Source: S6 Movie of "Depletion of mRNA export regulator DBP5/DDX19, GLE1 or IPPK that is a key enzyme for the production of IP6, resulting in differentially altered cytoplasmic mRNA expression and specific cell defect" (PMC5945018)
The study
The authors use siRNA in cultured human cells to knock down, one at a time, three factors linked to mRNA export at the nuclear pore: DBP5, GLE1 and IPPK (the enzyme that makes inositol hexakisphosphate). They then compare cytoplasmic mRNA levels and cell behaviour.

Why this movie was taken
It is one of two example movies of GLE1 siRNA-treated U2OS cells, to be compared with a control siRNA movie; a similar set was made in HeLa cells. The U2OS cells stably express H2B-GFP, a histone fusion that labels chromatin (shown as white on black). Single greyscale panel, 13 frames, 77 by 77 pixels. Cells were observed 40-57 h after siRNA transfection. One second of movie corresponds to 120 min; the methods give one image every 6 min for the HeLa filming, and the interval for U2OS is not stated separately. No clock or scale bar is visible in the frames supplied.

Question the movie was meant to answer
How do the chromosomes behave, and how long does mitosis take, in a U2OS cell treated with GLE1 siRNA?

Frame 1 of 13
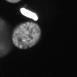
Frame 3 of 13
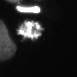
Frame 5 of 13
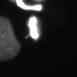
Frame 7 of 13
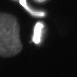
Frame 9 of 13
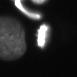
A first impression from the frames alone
A rounded chromatin mass appears beside the arc in a place that looked empty at the start. Seen: in frames 1-2 the area just above the plate's right half is in view and dark, apart from a faint speck nearer its other end. From frame 5 a rounded mass enters there, clearest in frames 9-10, brighter than the left interphase nucleus and dimmer than the arc. It keeps roughly the same offset from the arc's tip, so field drift alone does not explain why it was absent earlier. Established: in long metaphase arrests of other cells, cohesion fatigue or pole-directed movement can take chromosomes off the plate. Inference: the arc may thin because chromosomes leave it and gather near one pole. The main alternative is an unrelated nucleus moving in; a dim nucleus lies at the top edge on the other side of the plate in frames 1-4.

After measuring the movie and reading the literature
A neighbouring nucleus drifts in beside a bright arc
In this one movie, a rounded mass that appears beside a bright arc of chromosomes creeps in slowly from just outside the picture and largely ignores the arc's jumps, so it is probably a neighbouring cell's nucleus and not chromosomes that left the arc, although the cropped film cannot prove it.

What cannot be settled comes first. The uncropped field is unavailable, kinetochores are unlabelled, and the arc is clipped and cut by the top edge from frame 4, so signal lost from the arc cannot be balanced against the mass. Everything below concerns one object in one movie.

The filmed GLE1-siRNA U2OS cell divides below a second cell whose plate-like chromatin bends into a long arc. The first reader saw a rounded mass in the arc's concavity and suggested that chromosomes had left the arc for one pole. The mass is real: absent in frames 1-2, clear from frame 5, strongest in frames 9-11, gone in frame 13.

The constant offset does not hold. The mass's edge creeps inward at 0.52 +/- 0.05 px per frame across 7 of 7 measured frames, which, run backwards, puts it just outside the crop at the start. In 2 of 2 large arc jumps, +6.0 and -5.4 px, the filmed mitotic cell moved with the arc (+5.4, -3.7) and the mass hardly moved (+0.6, +0.1). The gap varies from about 3 to 10 px and closes in frame 11. Nuclei behaving independently of a mitotic neighbour are ordinary: in S1 the neighbour's edge stays within rows 30-32 in 13 of 14 frames. New objects entered a dark border in 2 of 5 other movies, S3 and S5.

Some measurements go against this reading. Mass and arc-tip steps correlate vertically (0.73, with a slope of only 0.06) and sideways (0.83), six steps each. The creep predicts row 4.5 in frame 12, but the edge had retreated to about 0.5. At equal depth the mass is brighter (193-208) than the S5 interphase nucleus (136-149). It has no saturated pixel in 5 of 5 frames and matches this movie's prophase nucleus (149-206), but blurred condensed chromatin could also stay unsaturated.

The source paper prints the movie in S10 Fig C with the mass unlabelled at 40 and 50 min. The passages read report delay for U2OS and scattering for HeLa; Figs 3, 4 and 5 add nothing on this object. The nearest paper opened, PMC3149067, shows H2B masses leaving arrested plates; PMC3492190 is similar. No departure is seen here, and the gap is dark in 4 of 4 frames from 7 to 10.

Seen: slow entry and weak coupling to the arc. Inferred: a neighbouring nucleus, about 80% likely. Polar chromosomes remain possible at about 10-12%. Why the arc bends and thins is untested. Nothing new is claimed.

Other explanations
1. Chromosomes leaving the arc for one pole (scattering or cohesion fatigue): about 0.12. For: position on one flank of a thinning arc; partial sideways co-movement (r=0.83, n=6); brightness above the S5 nucleus at equal depth; out-of-focus condensed chromatin could also stay below 255, since parts of the arc are unsaturated from f7, and the decondensing daughter in f13 has only 8% saturated pixels. Against: 2 of 2 large jumps not followed; no fragment seen crossing; gap dark in f7-10 (4 of 4). Untested: departure outside the crop or between frames.
2. The faint speck in f1-3 growing into the mass: about 0.02; it lies at the plate's other end.
3. Halo or compression artefact: about 0.03 for f5-11 (own peak and dark valley in f7-10); f3-4 signal could be halo.
4. Remainder, about 0.03: other cause, e.g. debris.
The top-left nucleus crossing over is excluded by coexistence in f5-8. Whole-field drift alone is not supported: arc, mass and left nucleus take different steps (the left nucleus edge is noisy).

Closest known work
PMC3149067 (passages opened), the nearest: in extended metaphase arrest a few H2B masses leave the plate, dispersion increases and the spindle rotates. Same: H2B imaging, long-lived plate, chromatin beside it. Different: masses are seen leaving the plate there; here the object enters from the border.
PMC3492190 (passages opened): under proTAME a few chromosomes detach, then many move to the poles. Same and different as above.
PMC5945018 (source, passages opened): scattered chromosomes in GLE1-depleted HeLa; this object not described.
Nothing is left as new: a neighbouring nucleus entering a crop is ordinary.

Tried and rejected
Arc-versus-mass summed signal: untestable (clipping, crop). Automatic row-0 peak failed in f3-4; fixed-column profile used. Circle fit usable only in f9-10. Left nucleus as drift reference: noisy, only a rough guide. My earlier statement that all condensed masses saturate is withdrawn: anaphase sets in f10 have 19-28% and a f13 daughter 8% saturated pixels. My earlier brightness match to the S5 nucleus is also narrowed: it compared its centre with the mass's edge rows; at equal depth the mass is brighter. Sideways midpoint in f12 failed (merged with the arc), so 6 steps used. Duplicate frames: none.

